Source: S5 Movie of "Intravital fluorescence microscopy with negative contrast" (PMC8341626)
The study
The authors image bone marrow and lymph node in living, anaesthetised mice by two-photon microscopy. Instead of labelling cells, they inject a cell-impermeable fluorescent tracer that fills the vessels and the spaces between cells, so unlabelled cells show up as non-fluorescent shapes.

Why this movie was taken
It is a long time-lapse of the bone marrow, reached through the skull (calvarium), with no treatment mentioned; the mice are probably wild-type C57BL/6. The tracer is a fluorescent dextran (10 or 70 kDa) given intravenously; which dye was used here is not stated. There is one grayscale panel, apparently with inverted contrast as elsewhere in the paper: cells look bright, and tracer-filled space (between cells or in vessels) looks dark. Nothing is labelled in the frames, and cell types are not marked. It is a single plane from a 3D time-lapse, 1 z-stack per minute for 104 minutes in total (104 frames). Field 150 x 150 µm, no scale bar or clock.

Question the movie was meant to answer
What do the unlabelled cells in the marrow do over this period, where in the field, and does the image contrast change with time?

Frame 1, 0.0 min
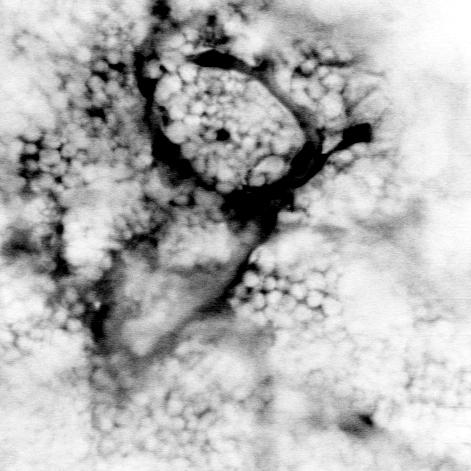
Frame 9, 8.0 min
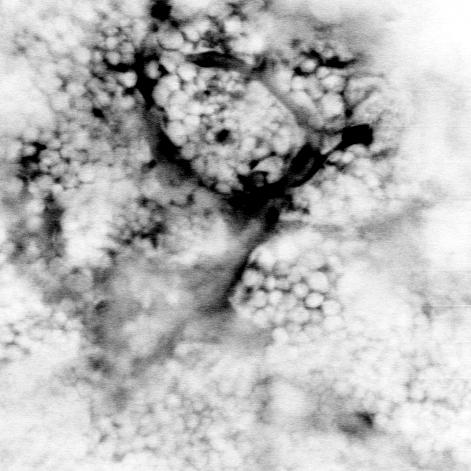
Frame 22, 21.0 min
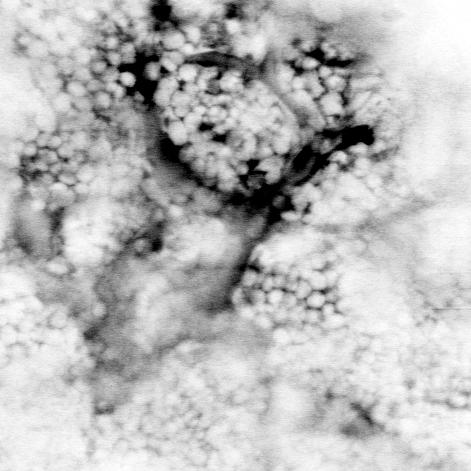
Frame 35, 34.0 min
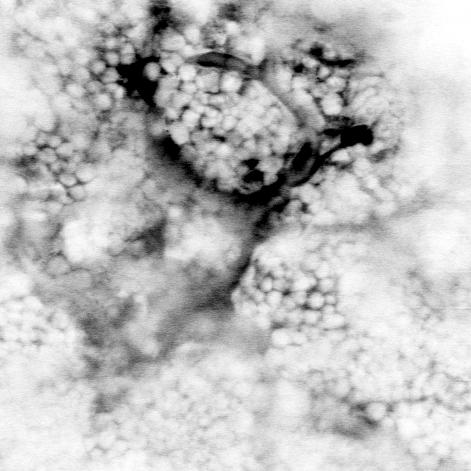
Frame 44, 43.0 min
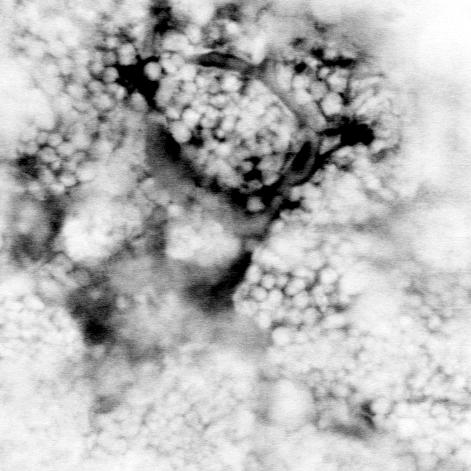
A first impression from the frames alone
A large wall-apposed cell disappears within about 10 min and a tracer-filled, lacy cavity replaces it and persists. At 0-2 min a large pale oval body, wider than its neighbours, excludes tracer at the island's sinusoid-facing edge. By 5-8 min its outline is broken by tracer, and by about 11 min its footprint is dark with thin curled pale strands. This lacy pocket lasts to roughly 56-58 min while cells around the rest of the island keep their pattern. Earlier notes record only a changed outline. The cell may have left into the sinusoid, a megakaryocyte may have shed or fragmented, or a membrane may have failed so that tracer entered, leaving a ghost. The last would matter because the tracer reports membrane integrity. A cell sliding out of plane and exposing plasma beneath is the dull alternative.

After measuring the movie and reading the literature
One edge cell fades; the bigger one stays
The large cell said to vanish from the marrow's edge is two bodies side by side: the larger stays in place for at least an hour, while a small neighbour fades and leaves a tracer-filled notch, most likely by slipping partly out of the imaged slice.

The original neighbouring z-planes would decide this case and are not published, so the cause below is inferred from one plane, at one site, in one movie.

The first reader saw a large oval cell at the marrow island's edge replaced within ten minutes by a lasting, lacy, tracer-filled cavity. Part of that is real. A pale outline about 14 by 8 µm borders the sinusoid at frame 1. Its lower-left part turns dark by frame 8, the local signal falling from 143 to 8. The dark area grows from 18 to 56 µm2 and stays enlarged until about frame 61. The field does not drift.

The oval is not one cell that disappears. Enlarged views show a partial tracer cleft dividing it at frames 1-3. The bigger, upper-right body stays bright in 61 of 61 frames and covers at least 35 µm2 in 60 of 61. What changes is a neighbour about 5 µm across.

That small body fades to almost nothing at frame 8. A fainter body then recurs at the same place: with the strand below left out, its area above a low threshold goes from 18 to 1 to 14 µm2 at frames 1, 8 and 13. Above a stricter threshold it only regains 6 of 16 µm2, so recovery is partial, and that it is the same cell is an inference. Its flicker follows five of six other structures even after common brightness is removed, but not a distant cluster. The simplest reading is a small cell near the edge of the optical section, shifting slightly in depth. Because its exclusion of tracer rises as well as falls, a ruptured ghost is unlikely, though display clipping and partial recovery keep it possible. For the larger body a ghost is contradicted.

Jitter alone does not make a notch that lasts 50 minutes. A lasting displacement is needed, and a second gap opening nearby shows that neighbours also rearranged. Departure into the sinusoid with replacement remains a real rival: S6 shows a cell at a vessel wall moving within minutes, and one-minute sampling could miss a transit. Megakaryocyte shedding has no direct support here.

The paper reports rolling, transendothelial and interstitial migration in this movie without describing this site; Fig 5 shows the S6 event instead. The finding is most likely ordinary cell movement at a sinusoid edge with section effects. A strand that intermittently seals the pocket between frames 37 and 47 is the one unexplained feature, and it depends on the threshold.

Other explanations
1. The small cell left into the sinusoid and another body took its place (about 18%). For: the pocket opens to lumen, recovery is incomplete, and S6 shows such movement within minutes. Against: no body is seen crossing the lumen in frames 5-8, though a one-minute interval could miss it; a body recurs at the same spot.
2. Membrane failure of the small cell, leaving a partly tracer-filled ghost (about 6%). For: the recurring body is grey, not fully tracer-excluding. Against: its exclusion goes up as well as down (area above 50: 1.0 to 14.1 µm2 in 5 min), in step with other structures. Display clipping at 0 prevents comparing tracer concentration with plasma. For the larger cell it is contradicted: ROI ≥133 in 61 of 61 frames.
3. Megakaryocyte shedding or fragmenting (about 4%). For: position at a sinusoid, where megakaryocytes send protrusions above 3 µm wide (PMC6211653); one lobed cell is not strictly excluded. Against: the persisting section is only 34-66 µm2 and no fragment train is seen; a thin section through a bigger cell cannot be excluded.
4. Artefact only: drift, splice or display change (about 5%). Against: shift ≤0.8 px, stable mean grey, and a notch lasting about 50 min.

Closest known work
Nearest: PMC8341626 (source, opened in passages): same movie and same class of event, cell motion at sinusoid walls. It does not describe this notch; all that is left as new is one local example and the unexplained strand.
PMC6211653 (opened in passages): megakaryocytes enter marrow sinusoids mainly as large protrusions, with intravital imaging of labelled cells. Same location; nothing is labelled here and no protrusion is seen.
PMC2823786 (opened in passages): immature B cells are briefly retained in marrow sinusoids before entering blood; compatible with a small wall-held cell, but measured by flow cytometry after in vivo labelling.
PMC8063926 and PMC5481742 (abstract openings only): megakaryocytes at the sinusoid wall and transendothelial platelet formation.

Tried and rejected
Full recovery of the small body, from a check: weakened, because that box included the strand; recomputed without strand rows, recovery is partial.
Flicker as common brightness: rejected in part. The small body's change does not follow the whole-field mean (r 0.04) but does follow a far region (r 0.53); partial correlations stay at 0.42-0.69 for five structures and vanish for the cluster. 
Line-striping ratio as a test of fast wobble: overlaps controls, no conclusion.
Strict bright-to-dark detector: found this site, and other loss or gain sites in every 10-frame window, so local turnover is common. In S6 it missed the visible migrating cell, so its null there was discarded; a relative threshold found the crossing site (peak 131 at frame 7, mostly 4-32 from frame 11).
Persistence after frame 61: larger-body ROI ≥100 in 42 of 43 frames; frame 73 is low (76), the frame with the largest sampled frame-to-frame change. Identity that late is not claimed.
One search for membrane-rupture ghosts in marrow with dextran found no match.

